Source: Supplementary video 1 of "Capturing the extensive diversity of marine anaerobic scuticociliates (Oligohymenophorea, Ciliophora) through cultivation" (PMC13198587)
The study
The authors collect marine and brackish sediments low in or free of oxygen, grow scuticociliates (small ciliated protists) from them, and describe the strains using live observation, silver staining, electron microscopy and 18S rRNA gene sequences.

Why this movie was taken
It is part of the live description of Metacyclidium pallium strain AKAMAS2, from tidal pool sediment in Cyprus. The cells are untreated and unstained. Cultures are non-clonal, kept with sediment and the original microbes, and some contain other protists. Living cells were viewed by differential interference contrast at 40–1000× and videos were made with a Canon 80D camera; the exact magnification is not given. There is a single panel, with no fluorescent marker, so colours report nothing specific. No clock or scale bar is visible in the frames supplied, and the frame interval and playback speed are not stated.

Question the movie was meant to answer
What do living cells of this strain look like, and how do they behave and move, if at all?

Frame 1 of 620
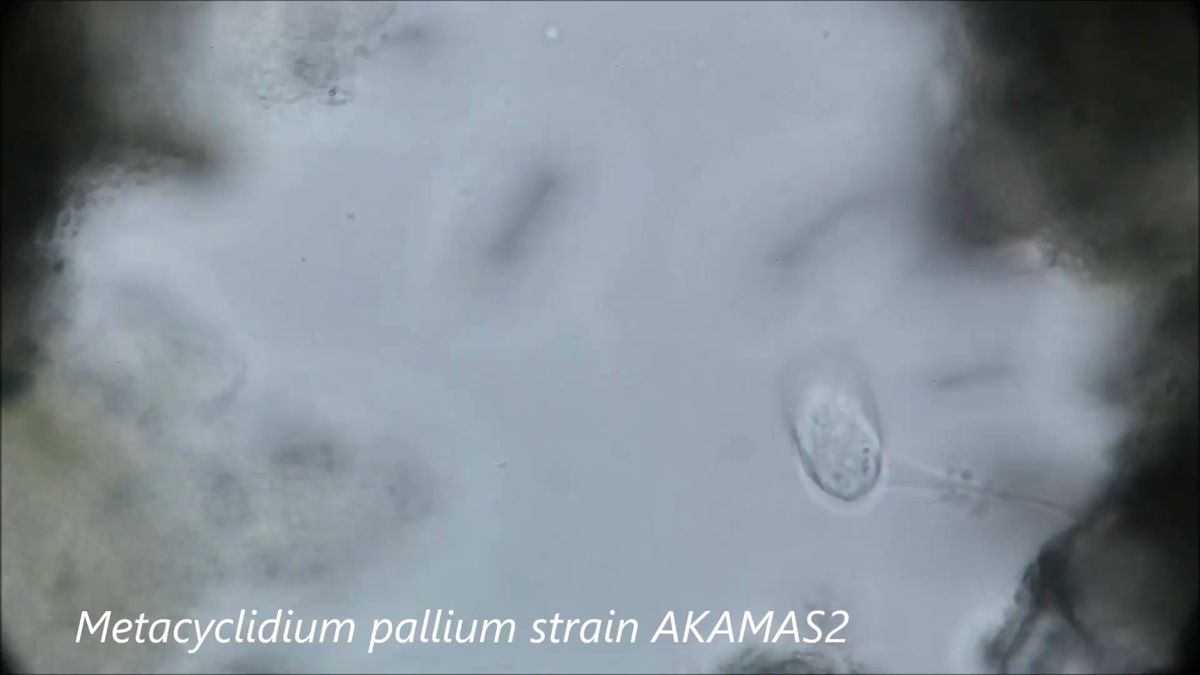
The system is a free-living, single-celled scuticociliate, *Metacyclidium pallium*, in a mixed community of low-oxygen sediment and microbes. In Cyclidium-like scuticociliates, body cilia drive swimming, while oral cilia move water and a sail-like paroral membrane along the mouth intercepts bacteria, which are then packed into food vacuoles. Such cells often alternate between fast darts and still spells of filter feeding, and many carry a long caudal cilium. Anaerobic ciliates commonly make ATP with hydrogenosomes, which this view cannot identify. The cells are untreated, so the movie probes their normal form and behaviour.

One oval cell, presumably the named strain, lies in open water between sediment clumps. Its sharp outline suggests that it is resting or moving slowly, though a single frame cannot show which. The granules and rounded inclusions in its cytoplasm probably include food vacuoles, but without stain I cannot tell them from other organelles. A faint, broad veil flares beyond one end; it could be the spread paroral membrane, consistent with feeding, or beating cilia. A thin strand runs from near the cell's side toward the debris. It may be a mucous thread or bacterial filament, and whether it tethers the cell is still open. The blurred elongate shadows could be other organisms or debris out of focus.

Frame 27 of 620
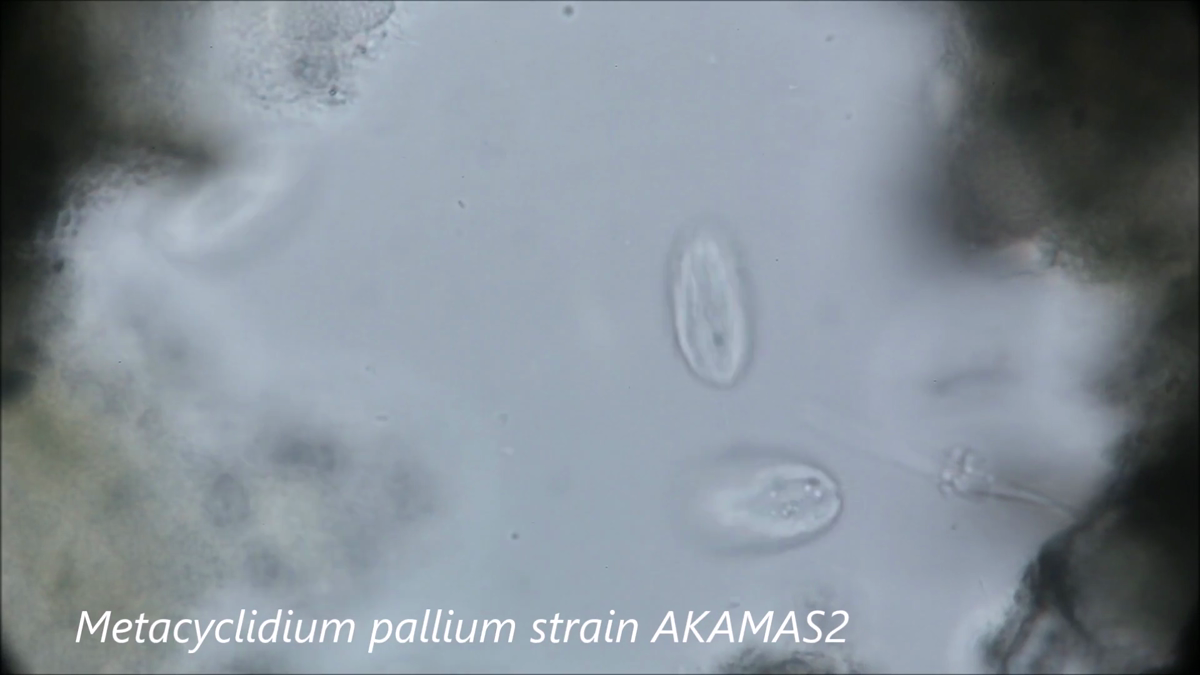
The cells are behaving in two ways: some swim fast through the gap between sediment clumps, while the granular cell near the strand slowly pivots. That cell swings through roughly a right angle and shifts only about half a body length, whereas the swimmers cross more than a body length within a few frames. Their body cilia presumably drive both, with uneven beating turning the pivoting cell, but individual cilia are not resolved.

The flared veil turns with the same pole of the pivoting cell, so it belongs to the cell. A spread paroral membrane during slow filter feeding fits, though no particle capture is visible. The strand stays fixed to the debris as the cell moves off, which argues against a firm tether.

At least two of frame 1's blurred shadows now look like swimmers out of focus. One slender cell in focus shows lengthwise ridges and no obvious veil; it is probably the same species with its membrane folded, but this mixed culture could hold another.

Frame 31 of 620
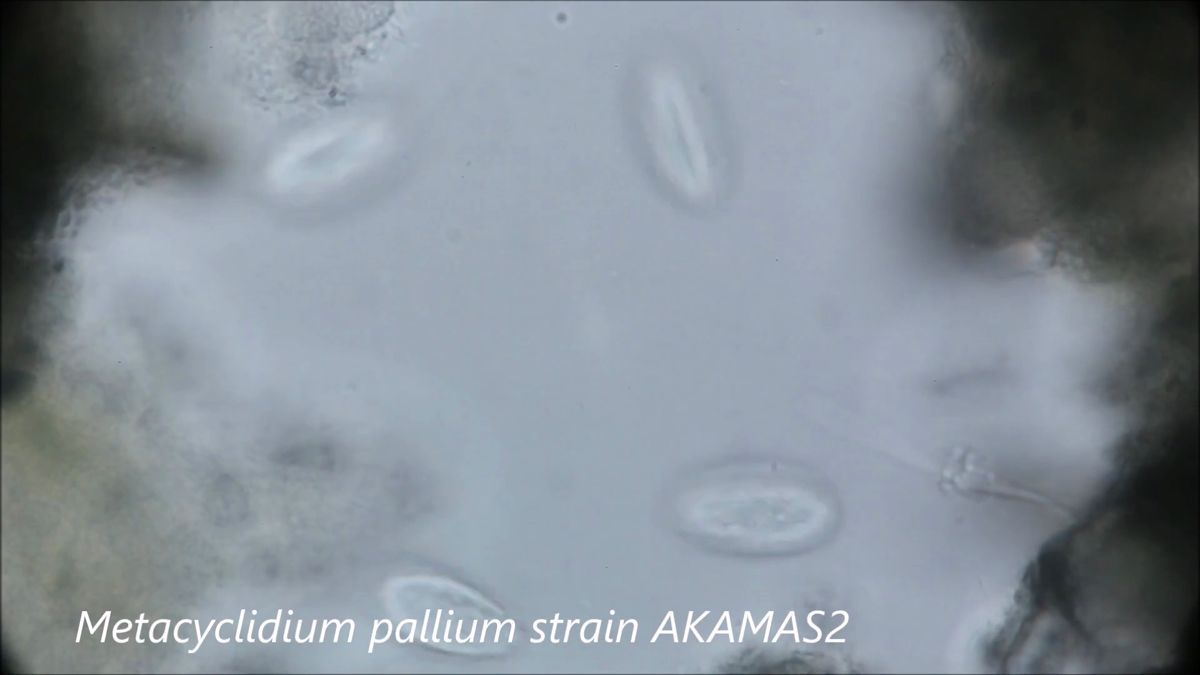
Several ciliates are now swimming independently through the gap, while the granular cell holds its place and tips level. The slender cell travels roughly one body length along its long axis. Another leaves the sediment edge along its own axis, and a third appears near the lower clump. Their different headings argue against bulk flow and fit propulsion by body cilia. The slender cell's narrower profile and more central groove could mean that it is rolling, as many ciliates do when swimming in a helix, but loss of focus would look similar.

The granular cell's faint end has become a continuous oval outline, while its granules have blurred. The earlier "veil" was therefore probably, at least in part, the unfocused end of a tilted cell, which weakens the case for a spread paroral membrane and filter feeding. Seen level, this cell is about as long as the slender swimmer, consistent with one species in different postures, though a mixed culture remains possible.

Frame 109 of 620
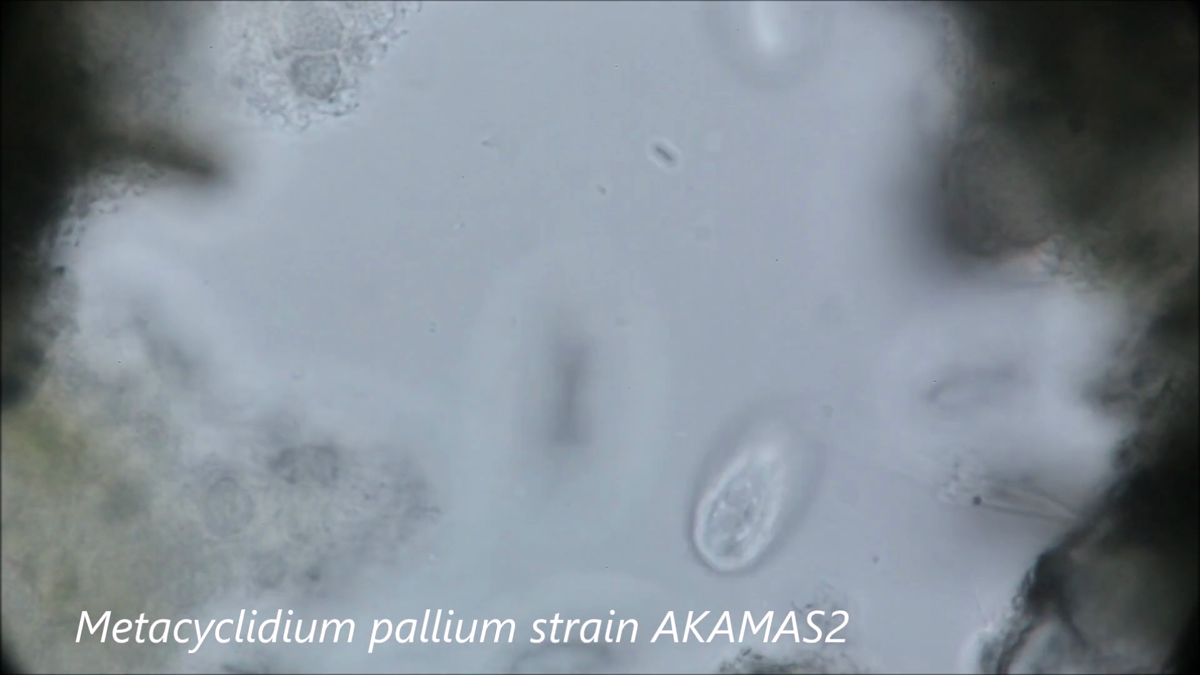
One ciliate holds station near the strand for most of this interval while others run past it, so neighbouring cells are in different swimming modes. The granular cell that pivoted earlier can be followed almost continuously: it turns slowly, tips between side-on and nearly end-on views, and ends only about one body length from where it began. It then leaves within a few frames by swimming off across the gap. The tilted granular cell now below the strand is a second one, which moved in from the lower sediment shortly before. Holding station would suit filter feeding, but no spread paroral membrane or particle capture is visible.

As the first cell turns, its surface shows lengthwise ridges in some views and its interior looks packed with granules in others. The ridges are probably ciliary rows and the granules probably include food vacuoles. Seeing both in one cell strengthens the one-species reading.

The dark shadow in open water moves from frame to frame, so it is probably a ciliate out of focus. The fainter streak beside the strand has barely shifted; it could be debris or a still cell at another depth. Pale rims surround whole cells as well as one pole, so defocus remains a strong alternative to a spread paroral membrane. Small rods drifting in the water are probably bacteria and potential prey.

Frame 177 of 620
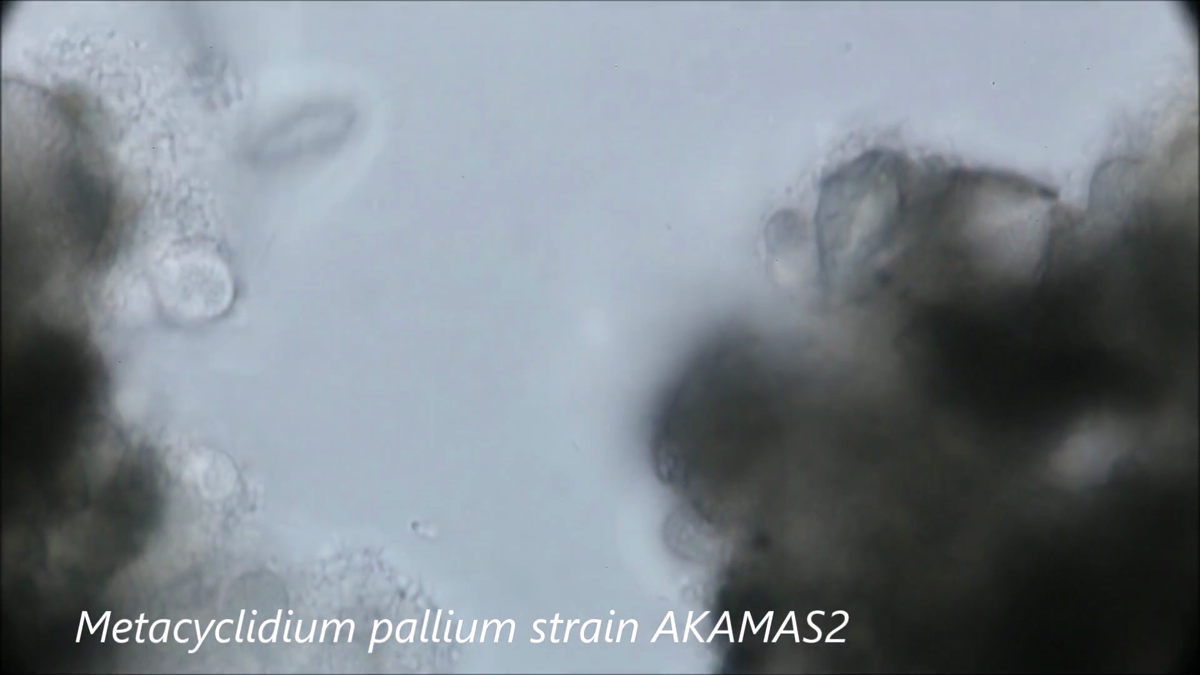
The ciliates keep swimming through the gap, and before the view moves on two similar-sized cells pass close together in sharp focus. Both have one broad, rounded end, a narrower opposite end and lengthwise ridges, probably ciliary rows, so they look like one species at different angles. One then tips nearly end-on and sinks out of focus while the other continues toward the strand, so they separate within a few frames and nothing shows contact or mating. A thin, clear flange edges one side of the lower cell. Because its body is in focus, this is better evidence for a paroral membrane than the earlier pale rims, although a cilia fringe or slight tilt remains possible.

The strand and its small cluster of refractile bodies stay with the debris as ciliates come and go, further weakening the tether idea.

The new scenery comes from the stage gliding along the same gap, so the sparser ciliates here do not mean a response. The blurred elongate cell near the new sediment entered in focus with lengthwise ridges, so it is a ciliate of the same kind arriving at the biofilm edge. A round granular body at that edge could be a cyst, a ciliate seen end-on or another protist.

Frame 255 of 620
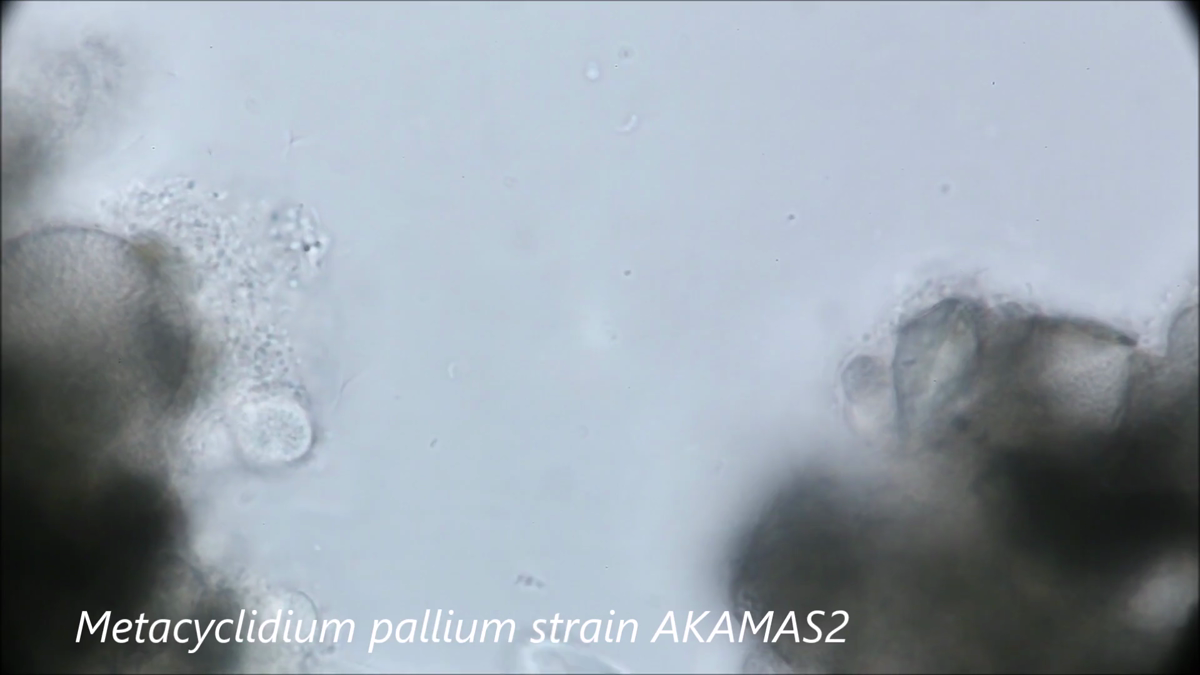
The ciliates pass through the open water in relay, none making a lasting stop to feed. After allowing for stage drift, the cell at the biofilm edge first turns sharply, glides out by less than a body length and fades in and out of focus. It then tips nearly end-on and runs about one and a half body lengths across the gap before sinking out of focus. As it goes, a second cell rises from the near edge, swims along its long axis past the far grain and leaves on the other side. A third crosses briefly near the sediment, and a fourth enters from the far side and runs straight across; its ridged flank is what now shows at the near edge. Slow turning followed by a run probably reflects changes in ciliary beating.

The first cell looks ridged, then granular, then round as it tips, while the second looks slender and granular throughout. Tilt and depth of focus can therefore explain most of the variety without separate cell types. Pale rims surround whole cells, so they add nothing for a spread paroral membrane.

The round granular body neither rotates nor leaves, making a ciliate seen end-on less likely; a cyst or another resting protist fits better.

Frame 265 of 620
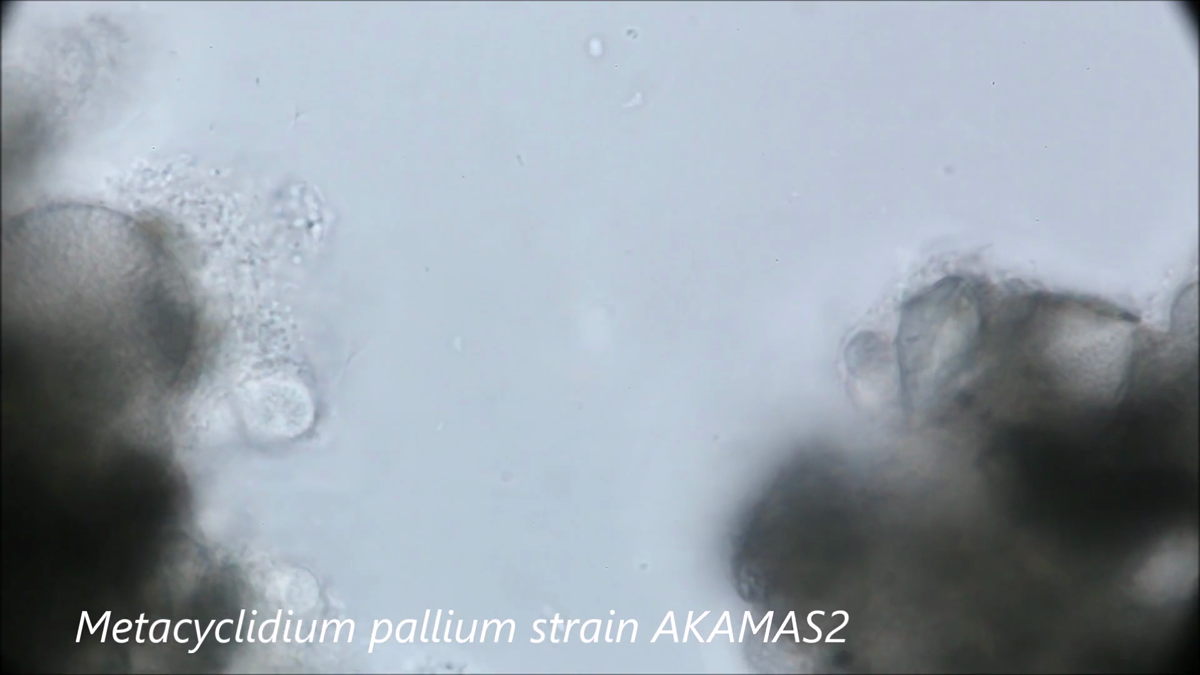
The ciliate at the near edge has swum out of view within about two frames, leaving the open water without a recognisable ciliate. A quick exit fits continued cilia-driven swimming. The gap stays empty only briefly, so this does not show the cells avoiding the area or settling to rest.

The attached community stays put: the round granular body and the rounded bodies on the opposite clump move only with their sediment, as the stage or preparation drifts slightly. This adds modest support for the granular body being a cyst or other resting protist, but its outline shows no distinctive cyst wall. The fine granules coating the nearby grain also hold together, so they are probably bacteria and organic matter in a biofilm, a likely food source near the ciliates.

Tiny specks in the water change position independently of the sediment; some may be swimming bacteria, but Brownian motion or weak flow could also move them.

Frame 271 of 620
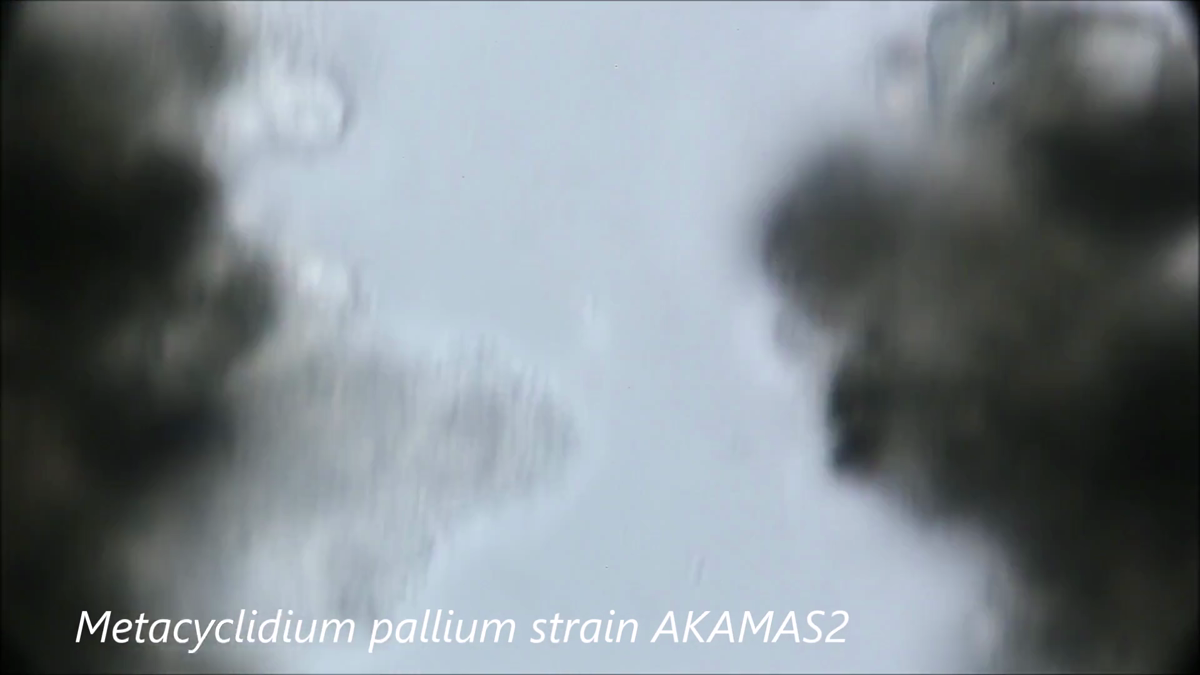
No change in the ciliates' behaviour can be read here: the stage moves to a neighbouring stretch of the same gap, and no ciliate is recognisable in the water. The sediment clumps on both sides, the round granular body and its paler neighbour all shift together by the same distance, so nothing attached has swum or let go. The apparent absence of swimmers tells us little, because a fast, pale cell would be easy to lose in the motion blur.

The move brings in a pale, finely granular mass that projects from the sediment into the gap, much larger than the ciliates seen earlier. It travels with the grains, so it is probably an attached floc of bacteria, their sticky secretions and organic matter, continuing the biofilm seen on the grain nearby. Such flocs could supply bacteria to filter feeders, but no grazing is visible. Its streaks run along the stage movement, so they are not evidence of cilia.

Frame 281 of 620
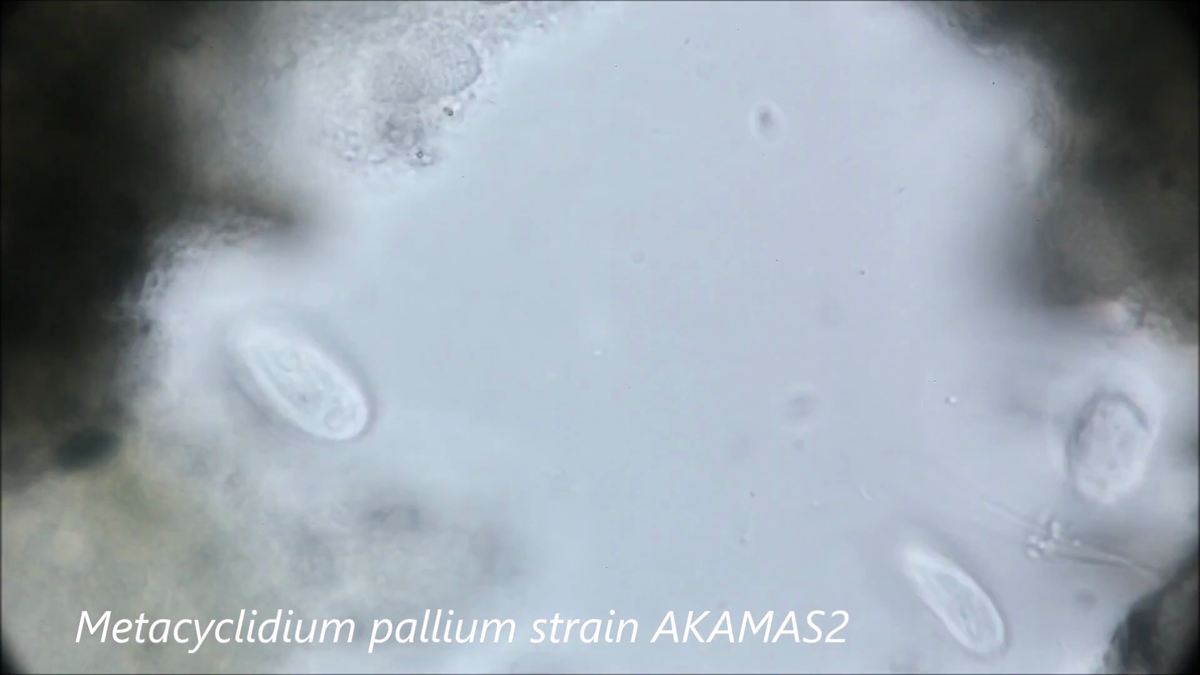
Three ciliates keep to the edges of the water as the stage settles on what looks like the first scene again, judging by the strand and its refractile cluster. Measured against nearby debris, each moves differently. The cell beside the strand turns through nearly a right angle within a few frames without leaving its spot, the slender cell advances about half a body length with its narrow end leading, and the third creeps about a third of a body length while tipping. Such independent motion fits each cell adjusting its own ciliary beat.

The third cell again looks slender and then granular, and its rounded inclusions are probably food vacuoles. The halos surround whole cells, so no spread paroral membrane can be identified.

Sharper focus shows that the floc also holds an oval, finely granular body nearly the size of the ciliates. It stays with the floc, so it may be a resting protist or a cyst. Loitering near bacteria-rich edges could help feeding, but no capture is visible.

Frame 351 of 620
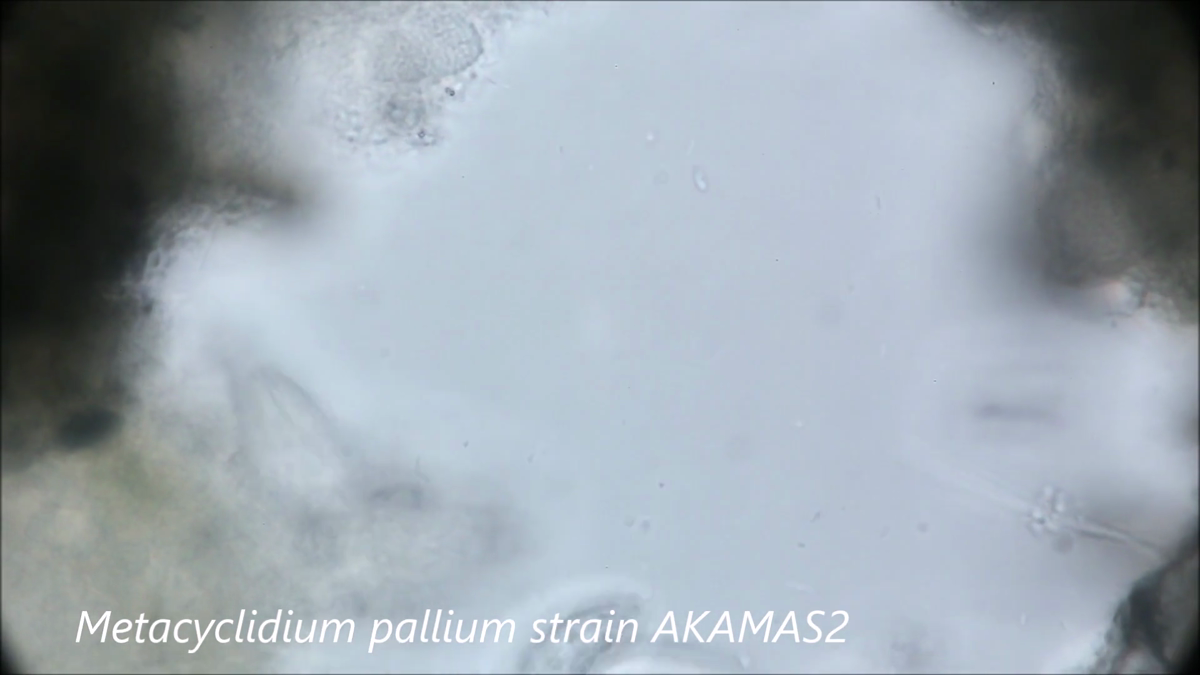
One ciliate parks against the floc for about twenty frames while the others cross open water. It swims in with its narrower pole first, lodges that pole between the floc and the sediment, and stays there. It then backs out along its own axis, broad pole first, tips nearly end-on and swims away. Backing and then turning resembles the avoiding reaction of other ciliates, in which the beat briefly reverses, but individual cilia are not resolved. The stay may be browsing of a bacteria-rich surface, though no particle is seen taken.

A thin, straight thread at least a quarter of a body length long projects from the parked cell's broad pole, which also holds a clear, round vesicle. A related Cyclidium-like scuticociliate carries a long caudal cilium and a contractile vacuole at the rear (PMC12366787), so the broad pole is probably posterior. The vesicle shows no clear filling or emptying, so a food vacuole remains possible, and the thread could be mucus.

The cell then joins two others in the gap. Two outlines overlap at different depths and part within a few frames, so this is no sign of conjugation. The open water later empties, leaving one faint cell over the sediment and another at the near edge. A dark streak near the strand barely shifts as swimmers pass; it could be debris or a still ciliate out of focus.

